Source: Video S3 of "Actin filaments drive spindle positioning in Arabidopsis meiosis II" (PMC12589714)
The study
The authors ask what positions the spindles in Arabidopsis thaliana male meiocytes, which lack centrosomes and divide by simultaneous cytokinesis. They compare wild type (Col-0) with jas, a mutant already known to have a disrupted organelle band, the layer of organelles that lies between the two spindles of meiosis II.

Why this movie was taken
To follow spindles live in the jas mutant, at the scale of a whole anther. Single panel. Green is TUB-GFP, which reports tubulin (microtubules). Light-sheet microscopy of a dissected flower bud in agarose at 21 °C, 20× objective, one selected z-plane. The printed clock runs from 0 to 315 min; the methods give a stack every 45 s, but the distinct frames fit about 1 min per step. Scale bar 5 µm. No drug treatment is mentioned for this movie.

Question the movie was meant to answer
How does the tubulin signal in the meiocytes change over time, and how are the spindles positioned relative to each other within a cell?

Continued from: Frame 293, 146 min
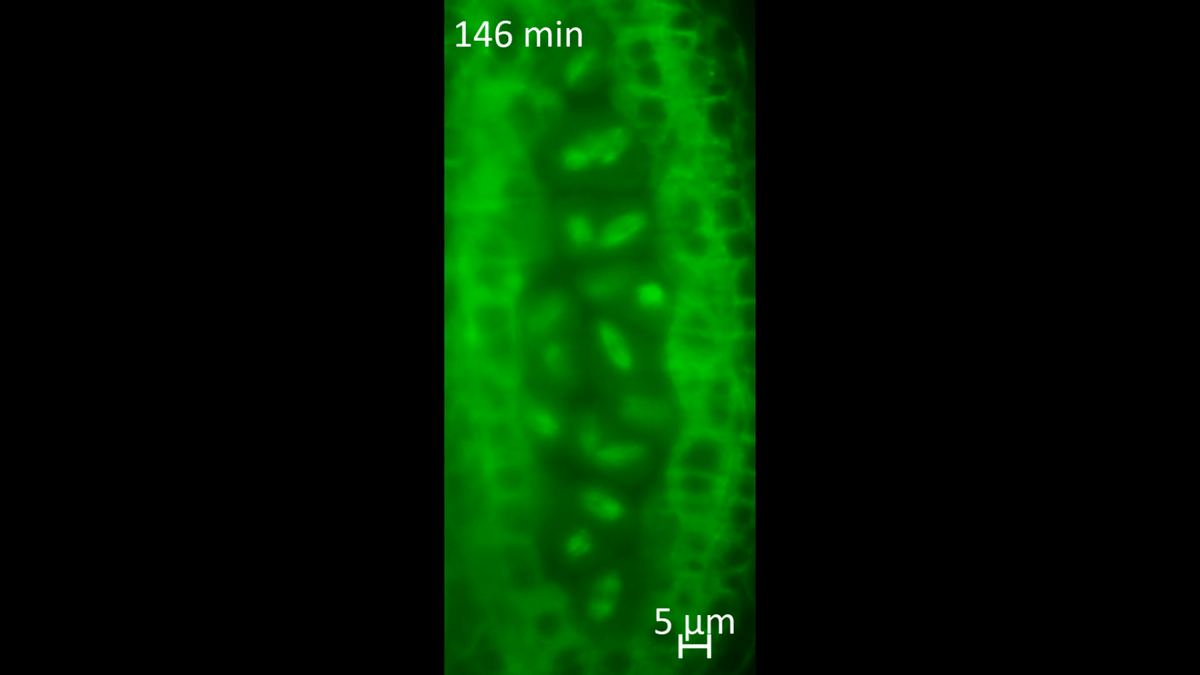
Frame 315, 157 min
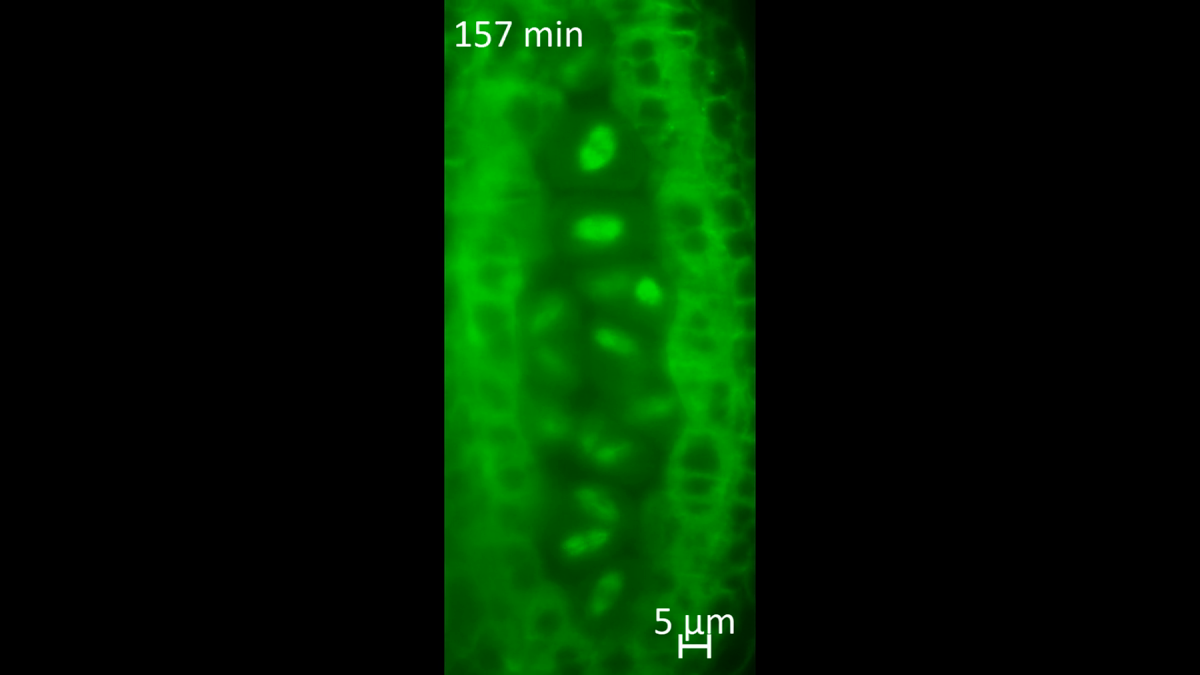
The upper two meiocytes are turning paired second-division spindles into single shared ones. In the second cell, the inner ends touched by 148 min, formed one continuous 11 µm array by 150, and contracted into a single lens about 8 µm long by 152. The topmost array also lost its lumpy outline, shortened from 12 to about 8 µm and turned toward the column axis. This stepwise merging in two cells makes fusion more likely than overlap in depth, and suggests that motors cross-bridge the touching microtubules, then refocus them into common poles. It also fits jas, with no effective organelle band between the spindles.

By 155 to 157 min both arrays are brighter, and the second has blunt ends, resembling the compaction before division I, so anaphase II may be near. A shared spindle could pool both chromosome sets, a plausible route to unreduced pollen.

Fusion is not universal: near the bottom, a pair now meets in a V while remaining distinct, and several other spindles in this plane are still separate.

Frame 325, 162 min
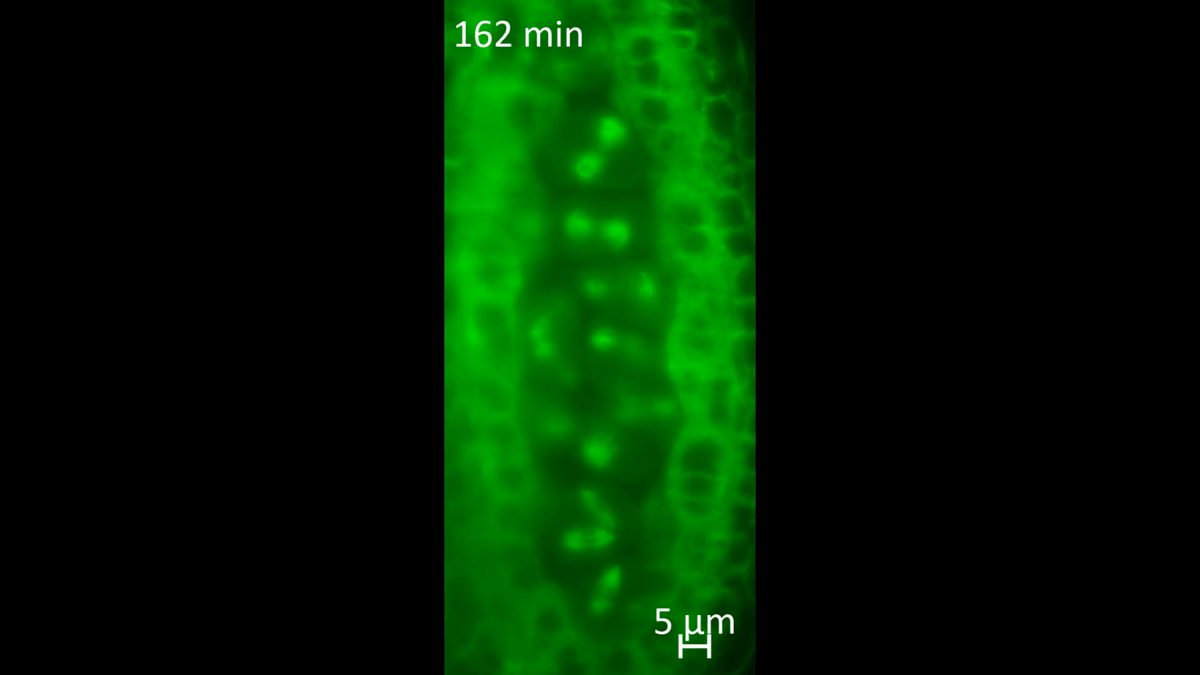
The upper two meiocytes are now pulling their shared spindles apart into two poles each, probably anaphase II. Compact at 157 min, both arrays dimmed at the equator by 158, stretched into dumbbells by 160 and left only a faint bridge by 161. At 162 min two dense TUB-GFP masses lie 6 to 7 µm apart in each cell, probably shortened kinetochore fibres drawn to the poles. In division I a dense midzone array followed, and none has formed here yet. The merged arrays could instead be reverting to two spindles, but the topmost cell splits obliquely along the column, not between its original left and right arrays. If both chromosome sets were pooled, two groups instead of four would yield unreduced nuclei, although chromosomes are unlabelled.

The left middle cell shows a different outcome. Its two separate spindles had come to converge in a V; from 161 min their outer halves fade and their bright inner halves meet, so neighbouring poles are probably joining during anaphase. In the right middle cell, spindles about 10 µm apart divide separately.

The lowest cells lag: their V-shaped pair persists and the bottom spindle shows an equatorial gap, perhaps its chromosomes. Above the V, two arrays drew into one round mass between 158 and 161, suggesting another merger or a spindle turned end-on.

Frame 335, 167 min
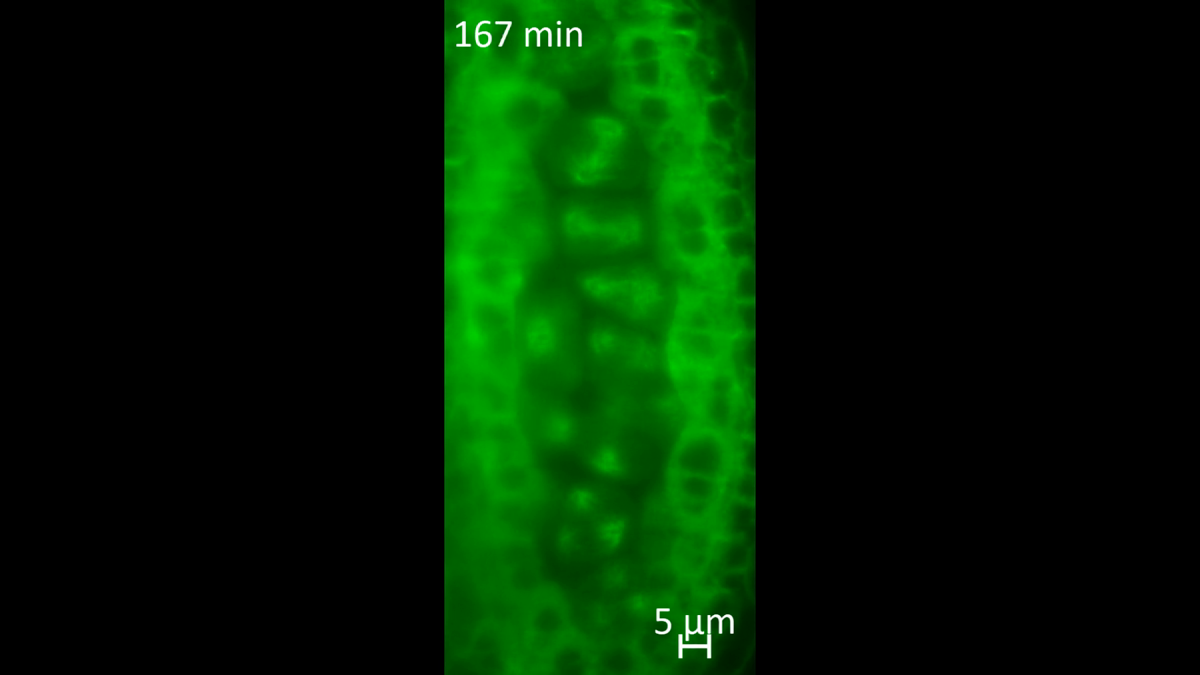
The meiocytes are carrying anaphase II into telophase, and the lower cells have caught up. In the upper two, the dense polar masses loosened while the thin bridge thickened into a continuous array, about 12 µm long in each. Kinetochore fibres are probably disassembling as microtubules fill the interzone. The midzone array missing at 162 min has thus formed, supporting one shared anaphase over reversion to two spindles.

Two other cells seem to share a pole without merging whole spindles. In the lowest V-shaped pair, held until 163 min, three TUB-GFP masses appeared by 164: one at each free end and a larger one at the vertex, 6 to 7 µm from both. In the left middle cell, the two inner masses fused into a single body by 164 to 165, while the outer ones faded, probably out of focus. If each joined pole pooled two chromosome sets, these cells would make one unreduced and two haploid nuclei, although chromosomes are unlabelled.

The bottom spindle also broke into separate, fading masses. The rounded array above the V has not visibly split, so an end-on view remains possible.

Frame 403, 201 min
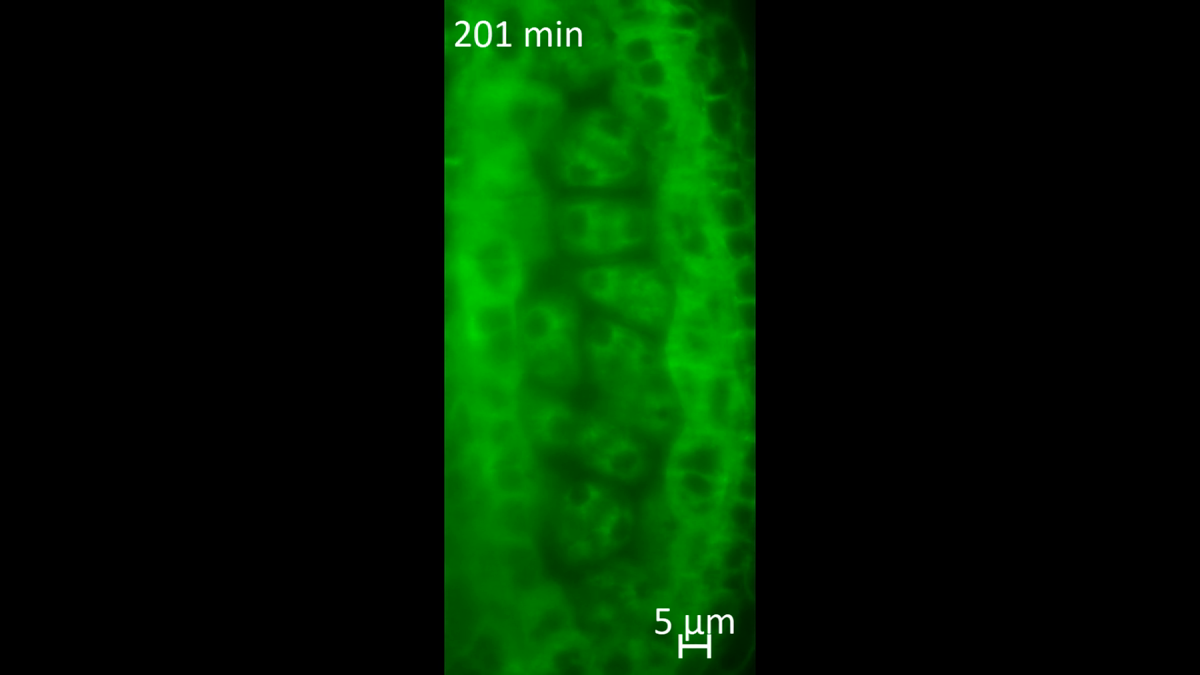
The meiocytes have completed the second division and are rebuilding nuclei, and the upper two now appear to hold two nuclei where a normal meiocyte would hold four. In the second cell the continuous midzone array broadened and loosened by 172 min, while round tubulin-poor zones with bright rims opened at both ends between about 172 and 178. They grew until about 190 and now lie 8 to 9 µm apart. The topmost cell does the same along its oblique axis. Two nuclei fit one shared anaphase and would make unreduced products, but a single plane could miss others and DNA is unlabelled.

Microtubules now fan from the nuclear surfaces into the shared cytoplasm. In other meiocytes, such radial arrays set the later division planes where they meet. No partition is visible between sister nuclei yet.

In the lowest V cell, both the upper free-end mass and the vertex mass became clear rimmed nuclei by about 190 min; the third, expected at the other free end, is hidden in a branched network. In the left middle cell the fused inner mass became one nucleus, as pooling at a joined pole predicts. The rounded array above the V also became one rimmed nucleus in plane, so its partner may lie above or below.

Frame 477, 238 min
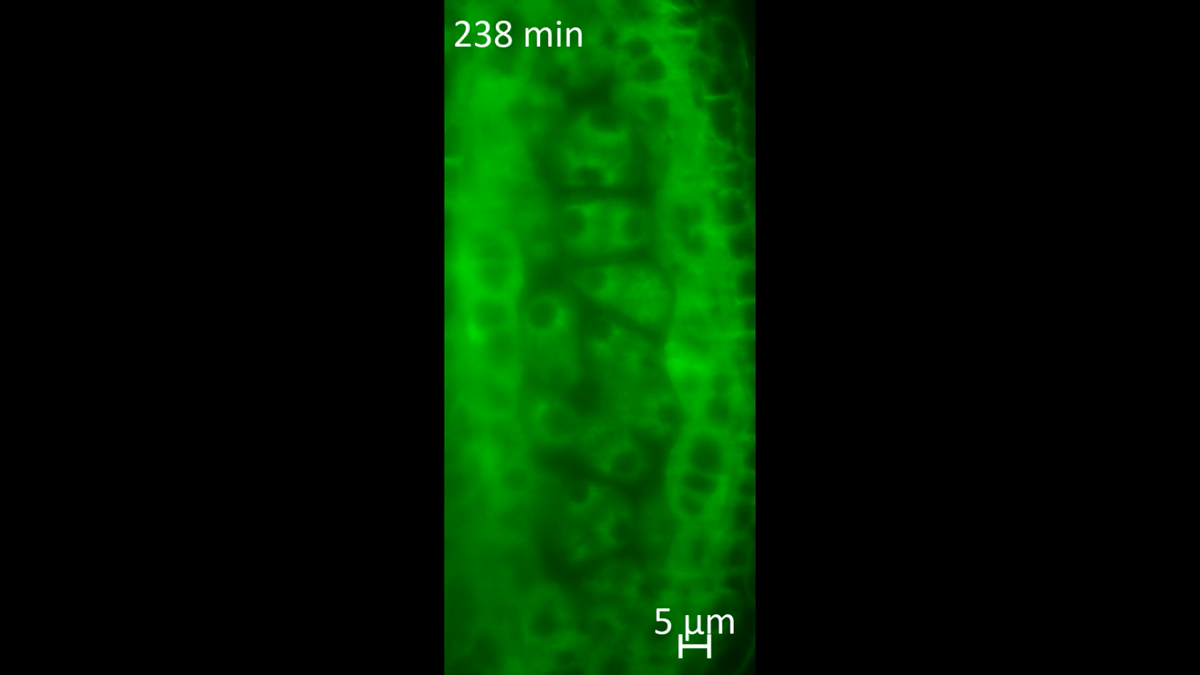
The meiocytes are in a slow stage after telophase II, spacing their nuclei within a shared cytoplasm before cytokinesis. In the second cell the two nuclei now sit at opposite ends, about 10 µm apart and slightly farther than at 201 min. TUB-GFP is densest on their facing sides, with a strip 5 to 10% dimmer midway that has changed little since about 190 min. Microtubules growing from opposing nuclei probably push or brace them apart. The dim strip might be where the arrays meet and a division plane will form, but it is faint and no partition is visible.

The topmost cell's nuclei have also moved toward its edges, and their axis has turned closer to the column. Both cells still show only two nuclei, which supports the shared-spindle reading, although others could lie outside this plane. The right nucleus of the second cell comes and goes in sharpness, so focus explains some of its clarity.

The V cell keeps two clear nuclei beside a branched network, so its expected third product remains unproven. The right middle cell, whose spindles had stayed apart, shows three nuclei in this plane, as a normal four-nucleus cell would.

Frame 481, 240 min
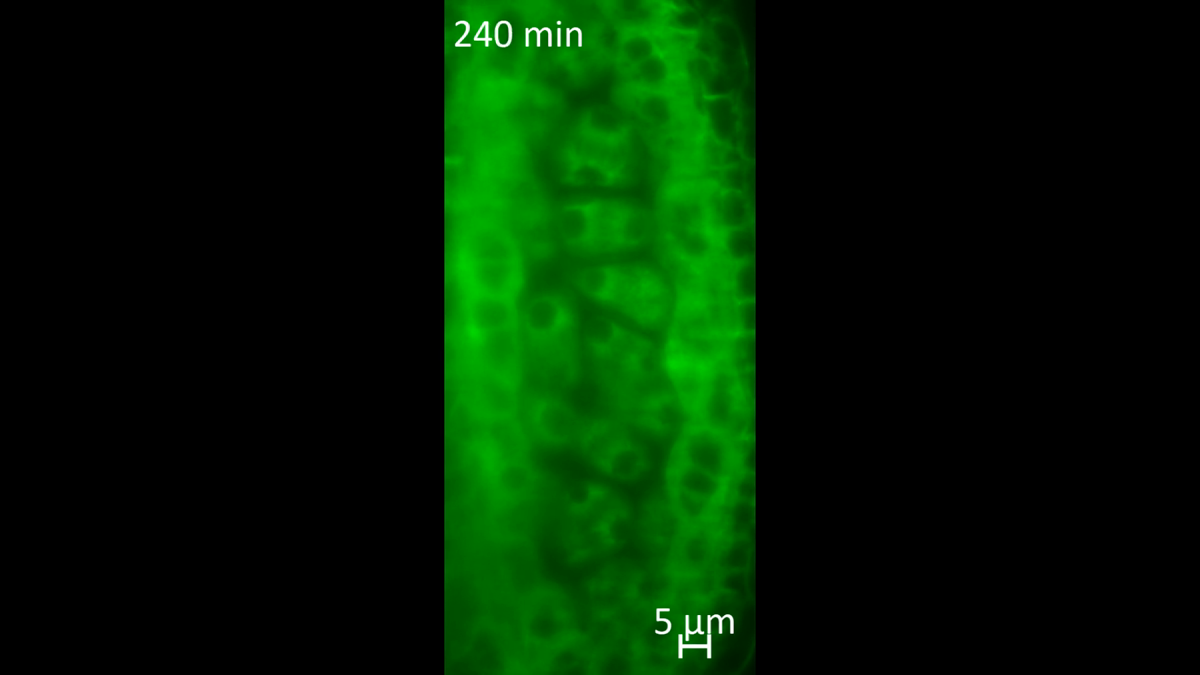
The meiocytes did not visibly advance in these two minutes: they are still holding their nuclei apart in undivided cytoplasm before cytokinesis. In the upper two cells, the two tubulin-free nuclei keep their spacing and TUB-GFP still fills the space between them. These arrays are therefore steady on this timescale, although individual microtubules are probably turning over within them, which this resolution cannot show.

In the second cell, the right nucleus looks slightly blurred again while the left stays clear, more likely a small focus change than loss of the nucleus. The dim strip between them is as faint as before, neither sharpening nor filling in, so it still only hints at a future division plane. No partition has appeared within any cell. The V cell still shows two clear nuclei beside a branched network, so whether it holds a third stays open.

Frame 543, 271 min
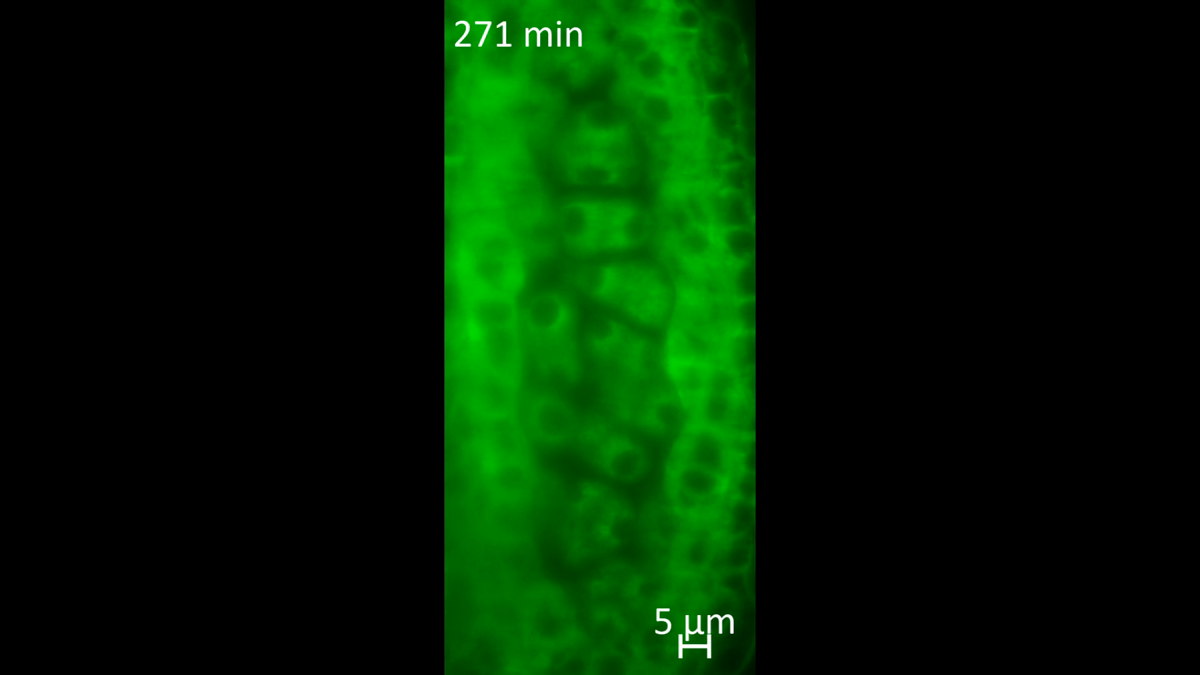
The meiocytes are still in the slow post-telophase II stage, and the microtubules in the upper two remain divided into two opposing arrays, one per nucleus. Both cells keep two tubulin-free nuclei, about 10 to 11 µm apart in the second cell, pressed toward opposite ends. TUB-GFP forms a band on the inner face of each nucleus with a dimmer strip midway; in the topmost cell this is clearest between about 256 and 266 min, after an uneven, one-sided spread. Growth from both nuclear surfaces, with fewer microtubules or some organelles where the arrays meet, could produce this. In the second cell the strip has stayed 5 to 10% dimmer throughout, so a site between the arrays persists, which fits a future division plane, although no partition has formed.

The second cell's right nucleus stays clear from 256 min, consistent with its earlier blurring being focus. No third nucleus appears in either cell, which favours two products. In the V cell, the upper nucleus has blurred, probably by leaving focus, while the nucleus at the former vertex stays dark and clear; a third is not seen.

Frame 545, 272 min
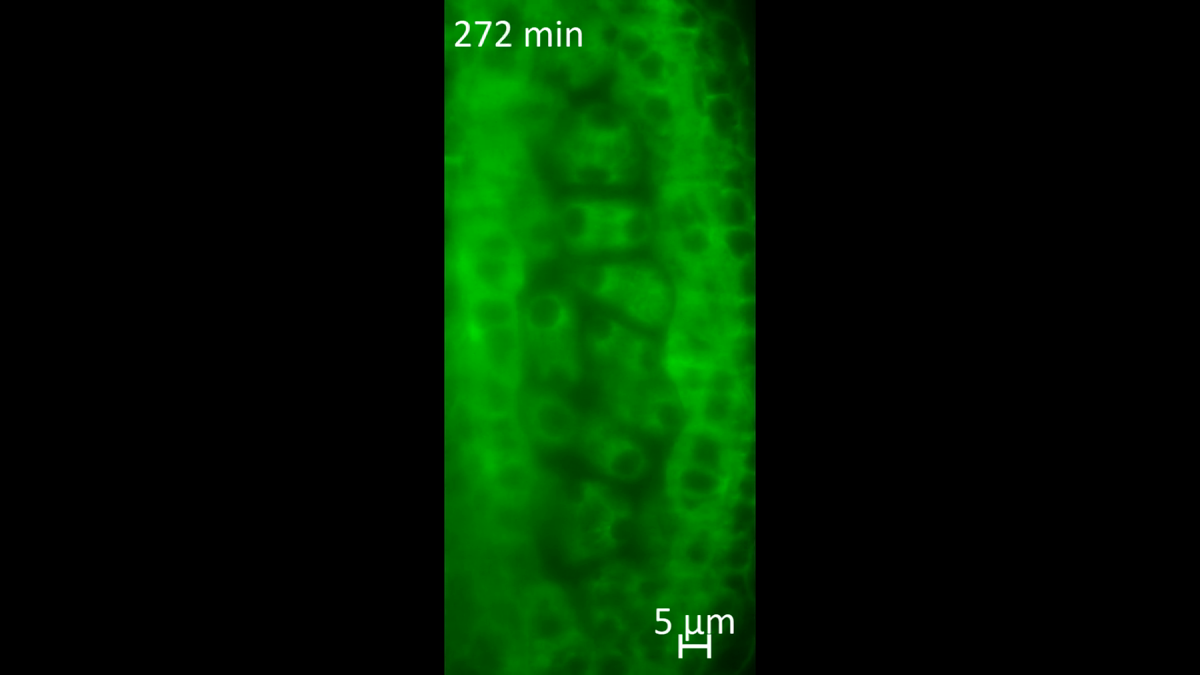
The meiocytes did not measurably advance in this minute: they remain in the post-telophase II pause, holding their nuclei apart in undivided cytoplasm. The upper two cells keep two tubulin-free nuclei each at unchanged spacing, with TUB-GFP densest on the facing sides. The whole field, tapetum included, dims by about 4% at once, so this is a change in illumination or display and not a loss of tubulin from the meiocytes.

The dim strip between the opposing arrays is still faint, and no partition crosses either cell, so it remains only a possible division site. In the V cell, the rounded nucleus at the former spindle vertex is plain beside the branched network, and the upper one is blurred. That makes two of the three expected nuclei, and no third is visible in this plane.

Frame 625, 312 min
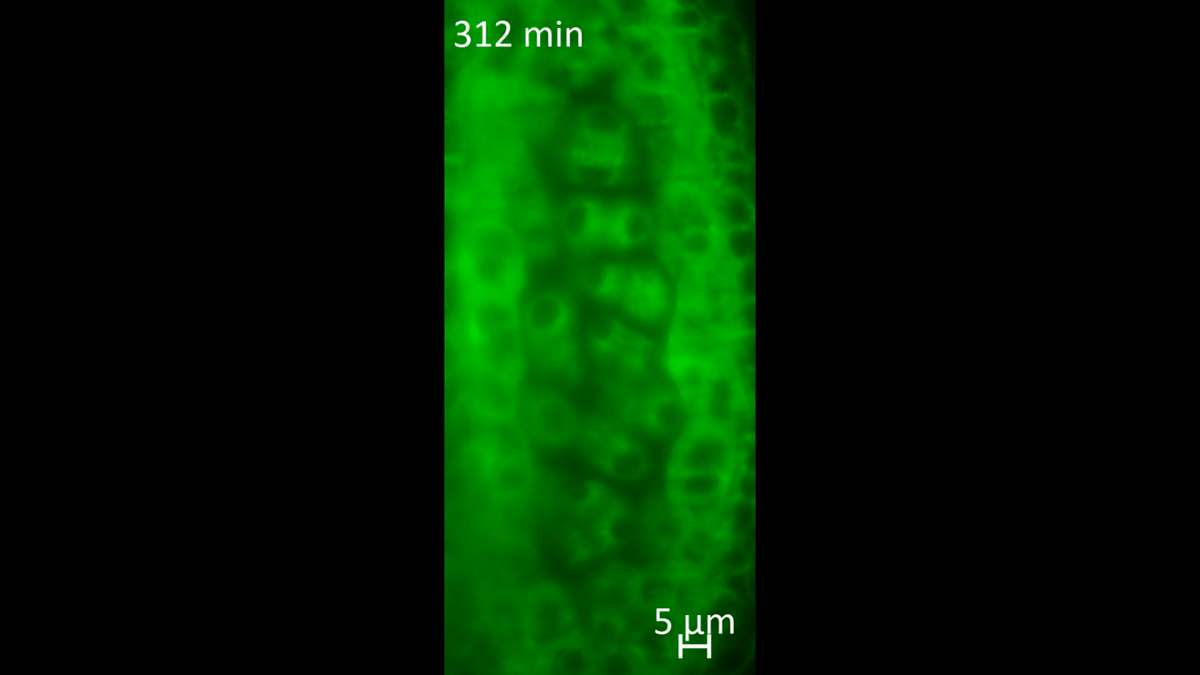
The upper meiocytes are still between telophase II and cytokinesis, but the arrays linking their nuclei are tightening, and the second cell has developed a waist. In the topmost cell, the broad TUB-GFP of 280 to 288 min narrowed from about 11.5 to 9.5 µm by 312 and became brighter against its surroundings, probably as bundles from both nuclear surfaces gather together. In other meiocytes, phragmoplast-like arrays persist between the nuclei until cytokinesis (PMC6559805).

The second cell's array kept a middle about 7.5 µm wide until 292 min, then narrowed there to about 5.6 µm by 312, more than it did beside its right nucleus. The faint dim strip is still present at this waist, so it remains a candidate division site. The steady narrowing could be early ingrowth of the cell edge or only bundling, and no partition crosses either cell. Both still show just two nuclei, consistent with the fused-spindle outcome.

The third cell's tubulin has clumped unevenly. The V cell shows two nuclei beside its branched network, so a third product remains unproven.

